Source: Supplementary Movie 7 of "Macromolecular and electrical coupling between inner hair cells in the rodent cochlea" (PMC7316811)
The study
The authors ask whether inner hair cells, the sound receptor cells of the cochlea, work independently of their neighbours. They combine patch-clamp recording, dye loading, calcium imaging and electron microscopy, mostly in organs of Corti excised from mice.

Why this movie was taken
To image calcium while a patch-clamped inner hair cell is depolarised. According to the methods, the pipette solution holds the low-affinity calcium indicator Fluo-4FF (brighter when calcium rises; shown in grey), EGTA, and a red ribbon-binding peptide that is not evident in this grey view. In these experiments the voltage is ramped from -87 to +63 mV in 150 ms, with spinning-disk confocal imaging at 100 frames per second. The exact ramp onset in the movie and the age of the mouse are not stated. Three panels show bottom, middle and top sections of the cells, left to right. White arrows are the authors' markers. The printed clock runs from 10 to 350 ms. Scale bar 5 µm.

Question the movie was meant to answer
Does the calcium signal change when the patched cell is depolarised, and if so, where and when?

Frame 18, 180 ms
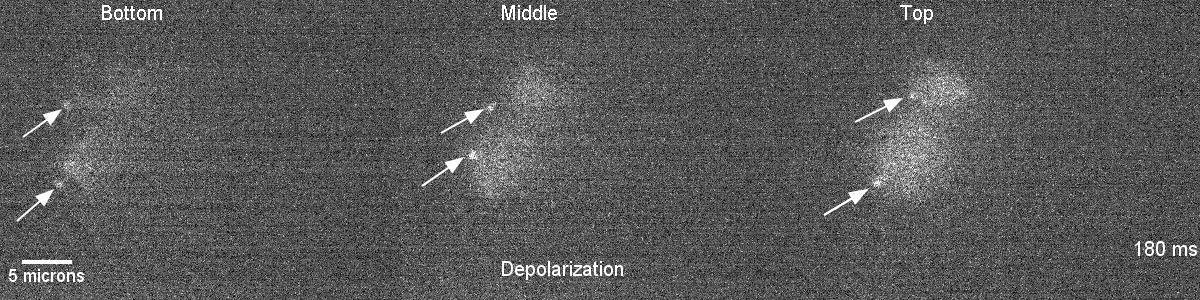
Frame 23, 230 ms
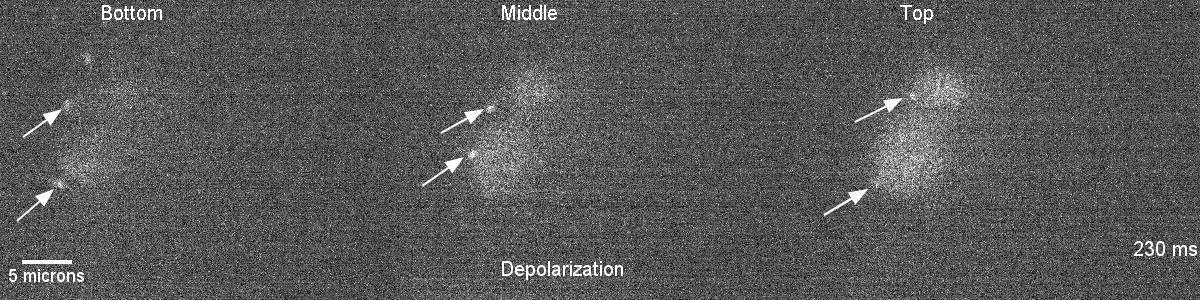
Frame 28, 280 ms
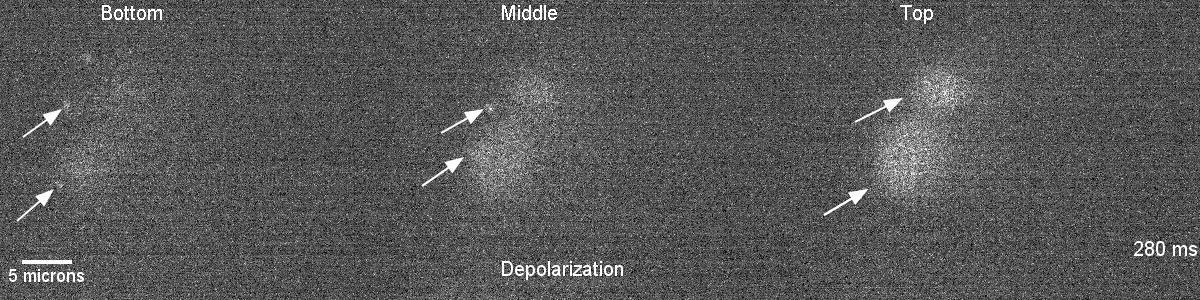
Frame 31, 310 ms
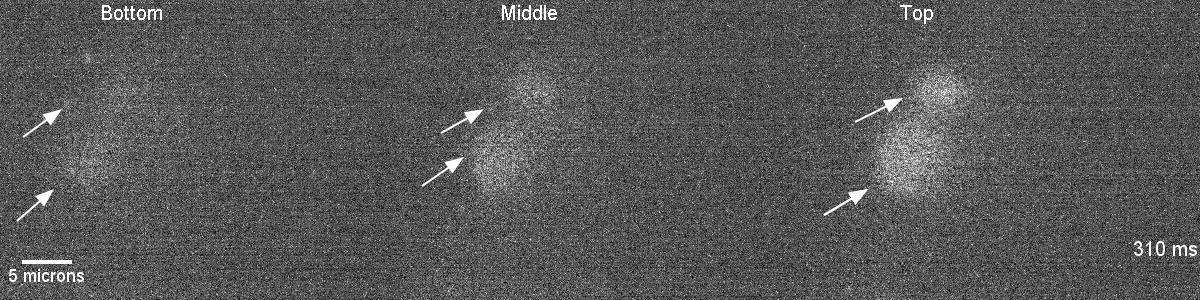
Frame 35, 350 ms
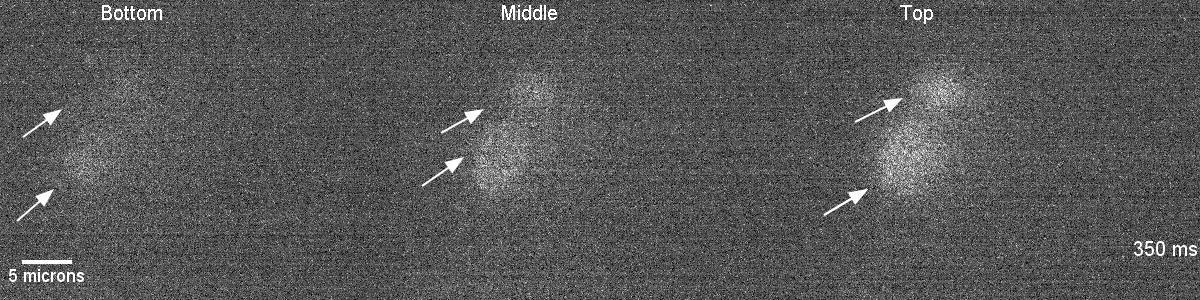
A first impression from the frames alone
The upper body's response looks stretched in time rather than delayed: similar onset, later end. Seen: onset is nearly together, but in every section the lower body's marked site fades first. In the middle section the upper site is still clear at 270-280 ms, when the lower one is nearly lost. Inference: if a coupled neighbour receives a fixed fraction of the ramp, its voltage follows a stretched copy. It would reach channel opening only slightly late but would approach calcium reversal much later, or not before the ramp ends. One attenuation factor could then explain both the near-simultaneous onset and the long tail, so the simultaneous onset does not argue against attenuation. The fluorescence pair could in principle estimate coupling strength.

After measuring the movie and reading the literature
Upper cell's arrowed calcium spots fade later
In one pair of joined sound receptor cells, the arrowed calcium spots start together but fade about 25-30 ms later in the upper cell, and because that cell is very probably the one holding the electrode, a weakened voltage reaching the neighbour is unlikely to be the reason.

What cannot be tested comes first: the movie does not mark the patched cell, ramp onset is unstated, no swap of the patched cell exists, and this is one pair. The mechanism is therefore inference.

When an inner hair cell is depolarised, calcium enters at its ribbon synapses and appears as small bright spots. Two coupled cells respond together here. The first reader saw the upper cell's arrowed spots fade later and proposed that it is the unpatched neighbour, following a stretched copy of the voltage ramp.

The timing is real. In 3 of 3 sections lower and upper marked spots reach half maximum within about 1 ms of each other, and the upper falls through half maximum 25-30 ms later, whatever aperture or threshold is used. Motion and clipping do not explain it.

The explanation is not supported. First, the cells are very probably the other way round: the top row of Supplementary Fig. 10 matches the movie in 7 of 7 spots tested, the other two-cell rows do not by eye, and the upper cell there is patched. Second, one stretch factor should also delay onset; the delay is missing by 4.0±1.5 ms if the ramp starts at the printed label, by 11.2±1.9 ms if at 110 ms. Third, spots within a cell differ as much as the cells do: ends shift about 30 ms between sections, the second top spot on the upper body is not clearly longer than the lower cell's, and an unmarked bottom spot lasts far longer.

Ordinary differences between synapses explain this best, but which difference is open. In joint fits a slower clearance lag scores best overall (chi2 351), then a different reversal (380), voltage scaling (427) and no difference (479). Lag is clearly ahead only in the middle section; bottom ties and top prefers reversal. If the ramp is forced to the label, reversal (593) beats scaling (621) and lag (659), but channels would then half-open near -65 to -69 mV against the paper's mean of -24 mV. No fit is good in absolute terms.

Nearest known work: decay components of 7-12 and 62-91 ms, with wide spread, at these active zones, and voltage dependence differing between a cell's synapses. The source compares amplitude and activation, finds no difference, and its averaged falling limbs show no longer response in patched cells. It shows only maps for this pair. What is left is one pair's site-to-site variation, and a caution: this fluorescence pair should not be used to estimate coupling strength.

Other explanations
1. Attenuated ramp in a coupled neighbour (first reader; about 5%). FOR: upper end later in 3 of 3 sections; a scaling of 0.89-0.91 for the upper cell improves the joint fit over no difference (427 v 479); with the ramp forced to the label it beats lag (621 v 659). AGAINST: the longer response is in the cell very probably patched, opposite to the prediction. Separate reversal fits better than scaling under both timings. One stretch factor (1.19-1.34) should also delay onset; the delay is missing by 4.0±1.5 ms (ramp start at label), 8.2±1.7 (130 ms) or 11.2±1.9 (110 ms). At the label start single sections are weak: 6.1±2.7, 3.3±2.2, 2.6±3.3. Mean junction ~35 MΩ against 2.05 nS gives about 7% loss (my arithmetic); but Fig. 3 (n=3 pairs) shows junctions vary and includes one much weaker.
2. A patched-cell-wide slower clearance (about 10%). FOR: 3 of 3 marked pairs. AGAINST: top upper site lacks a late tail; second top spot is not longer.
3. Focus, motion, bleaching or display artefact (about 5%). FOR: low signal to noise, 8-bit display, section-dependent ends. AGAINST: both cells share each frame, no shift, clipping works the other way.
4. Neighbour voltage running ahead through its own inward current (about 2%). FOR: right sign. AGAINST: onset should shift equally; scaling of the lower cell does not help (478 v 479).
(Rival 2 is a subset of the clearance option, so these do not sum to 100%.)

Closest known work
Nearest: PMC7902005 (opened, passages): Fluo-4FF line scans at single inner hair cell active zones, fast 6.6/11.9 ms and slow 62/91 ms decay with large spread. Same: variable, slow decay of the spot signal. Differs: single cells, two-photon, strain comparison.
PMC7316811 (source, opened): same recording; compares C1 and C2 amplitude and half-activation, not duration.
PMC7917556 (opened, passages): same ramp and 100 Hz imaging; voltage dependence differs between sites of a cell. Differs: no coupled pairs.
PMC11668530 (opened, passages): summarises heterogeneity between synapses of one cell.
PMC5773603 (opened, passages): STED imaging; no clearance kinetics in what I read.
PMC2657422: tried, not in the open collection.
Left as new: only that, in one coupled pair, arrowed spots shared onset but not end. Searches listed no paper by title or abstract on this.

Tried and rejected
Single-site fits with ramp starts at 105 and 150 ms. Joint two-cell fits with five models and two ramp timings: these weakened my first preference for clearance, which is now not separated from a reversal difference. Single-stretch timing test at three starts. Motion, clipping, body brightness, repeated frames. Taking the label as the ramp window: physiologically implausible, not proved wrong. Matching the movie to the other 4 two-cell rows of Supplementary Fig. 10: no match by eye, not registered numerically.

